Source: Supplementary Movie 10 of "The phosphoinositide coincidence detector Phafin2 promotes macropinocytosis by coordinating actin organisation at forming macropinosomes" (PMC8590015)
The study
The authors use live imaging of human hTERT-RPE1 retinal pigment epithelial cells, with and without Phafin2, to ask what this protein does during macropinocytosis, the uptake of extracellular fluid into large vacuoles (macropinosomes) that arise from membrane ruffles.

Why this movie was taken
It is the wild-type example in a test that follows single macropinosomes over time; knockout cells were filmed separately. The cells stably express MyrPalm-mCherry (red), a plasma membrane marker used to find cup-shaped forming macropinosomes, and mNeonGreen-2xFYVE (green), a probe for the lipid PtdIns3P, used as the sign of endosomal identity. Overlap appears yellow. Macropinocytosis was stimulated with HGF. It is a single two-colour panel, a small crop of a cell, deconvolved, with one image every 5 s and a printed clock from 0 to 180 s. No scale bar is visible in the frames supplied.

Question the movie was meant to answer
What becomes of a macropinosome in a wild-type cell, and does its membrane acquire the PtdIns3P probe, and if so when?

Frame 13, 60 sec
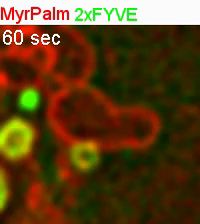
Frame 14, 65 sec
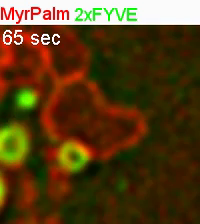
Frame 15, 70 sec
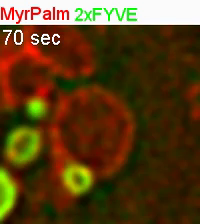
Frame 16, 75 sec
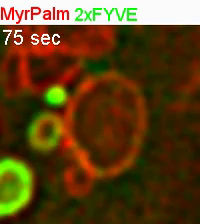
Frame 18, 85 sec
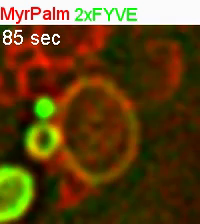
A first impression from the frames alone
The vacuole rounds up as PtdIns3P first becomes detectable. Seen: the wall is notched and two-lobed at 60-65 s, nearly circular at 70 s, and carries a weak but broad 2xFYVE rim by 75 s. The first trace is at 65-70 s. Established: young macropinosomes must pass through cortical actin, and Vps34 makes most endosomal PtdIns3P. Inference: mechanical release and lipid conversion may be coupled, as if loss of an actin cage exposes the membrane to Rab5/Vps34, or early PtdIns3P recruits factors that loosen actin. The 5 s sampling does not resolve the order, and this is one vacuole.

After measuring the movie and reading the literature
Drinking vacuole rounds up as endosomal lipid appears
In one filmed cell, one squashed new fluid-filled vacuole became round within about 10 seconds, around the time its wall first showed an endosomal lipid; the source paper already describes this order of events, and whether one causes the other is untested.

No file here can test whether rounding and lipid gain are coupled: that needs an actin probe, many vacuoles and a perturbation. What can be judged is whether the coincidence is real, in 1 of 1 vacuole, and whether it is known.

A newly closed macropinosome is squeezed beneath the cell surface before it becomes an endosome-like vacuole. In this movie the wall is two-lobed to 65 s and nearly circular at 70 s: circularity goes from 0.69 at 60 s to 0.95, aspect ratio from 2.26 to 1.12, and it then stays a smooth oval. Outline length hardly changes, as if a squeezed bag relaxed, but area rises 41% and a single plane cannot exclude a change of section.

The PtdIns3P probe was compared with the same outline placed elsewhere in each frame. It is absent to 50 s, marginal at 55-60 s, weak but above all 150 copies at 65 and 70 s, and unmistakable from 75 s. The fitted onset is 63 s (59-66.5 s). A cruder displaced-outline control gave values as high as the 65-70 s trace at 35-40 s, so only 75 s onward is secure. Nothing shows that rounding comes first.

Other movies give context, not repeats (0 of 5 can test the pairing). In Movie 16, 2 of 2 vacuoles round up after being squeezed, by eye; the larger one carries actin while squeezed and a weak Phafin2 rim once round. Yet it was already a smooth oval before the squeeze, so roundness alone is no sign of escape. In the knockout movie the one vacuole partly rounds, from aspect ratio 2.3 to 1.5, with no probe, and collapses.

The source paper already gives the sequence. Vesicles leave the actin coat through gaps, become completely round, and directly afterwards gain endosomal identity; they are irregular in the first Phafin2 stage and perfectly round in the second. Fig. 5g draws this order and Fig. 5h prints this vacuole, without the rounding frames; Fig. 6k and Fig. S5 agree.

What remains is a 5 s trace on one vacuole. Independent clocks explain it as well as a trigger does. An actin effect of early PtdIns3P is possible through the paper's Vps34-independent pool, which this probe barely sees. Fusion with a small PtdIns3P-positive ring that vanishes at 75 s is open but weak.

Verdict: a real coincidence, already described as a sequence by the authors; the causal reading is untested.

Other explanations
These are not all mutually exclusive; the percentages are judgements.
1. Independent clocks: actin loss and Vps34 recruitment each follow closure with similar delays. About 50%. For: points (a)-(c) under the best explanation. Against: nothing measured here excludes it; the paper places coat escape directly before endosomal identity, which is order and not cause.
2. Coat release triggers the lipid: about 15%. For: the coincidence, 1 of 1. Against: fitted onset 63 s is not later than the main rounding step; knockout case.
3. Early PtdIns3P loosens actin: about 10%. For: onset could lead by a frame; the paper reports a Vps34-independent PtdIns3P pool during the actin stage. Against: that pool is barely seen by 2xFYVE, and SAR405 preserved the first Phafin2 phase; rounding under SAR405 was not measured.
4. Change of optical section as the main cause of the shape change: about 15%. For: area rises 41%, single plane. Against: outline length nearly kept, wall still well defined in red.
5. Fusion with a small 2xFYVE-positive ring that touches the vacuole from about 30 s and is gone at 75 s: about 10%. For: its green (about 93,000 at 70 s) vanishes while the rim rises from 4.5 to 11-12, and the lower rim is somewhat brighter at 75 s. Against: rim trace precedes its loss, rise continues steadily, and it may have left the plane.
6. Display or bleaching artefact: under 5%.

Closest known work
PMC8590015 (opened; source paper, nearest): same order of squeezing, rounding and endosomal identity, and the same vacuole in Fig. 5h. Left as new: only a 5 s trace of shape and 2xFYVE on one vacuole.
PMC8325962 (opened, passages; JIP4): same MyrPalm/2xFYVE assay, vesicles either gain 2xFYVE or re-fuse; the passages read do not link shape to onset.
PMC8654373 (opened, passages; CapZ): dense F-actin around RAB5 vesicles impedes fusion and early endosome maturation; same barrier idea, other organelle, no shape readout.
PMC5469940 (not opened, abstract only; MYO6): cortical actin, PI(3)P and endosome maturation linked on signalling endosomes, where F-actin and PI(3)P accumulate together.

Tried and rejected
First tracing missed the right lobe before 65 s; replaced. Displaced-contour null of a check is biased by the lumen edge; replaced by relocated outlines, with the adverse values still reported. Exclusion masks leave few points after 100 s in a check. Fusion test by angular profile: not decisive. Movie 5 (SAR405) has no membrane marker and single vacuoles were not tracked, so it answers nothing about rounding without Vps34. Movie 18 has no lipid probe; Movie 9 is sampled at 30 s. Knockout outlines at 50-60 s include touching membrane, so aspect ratio is used, not circularity. Phafin2 on Movie 16 was judged by eye, not measured.

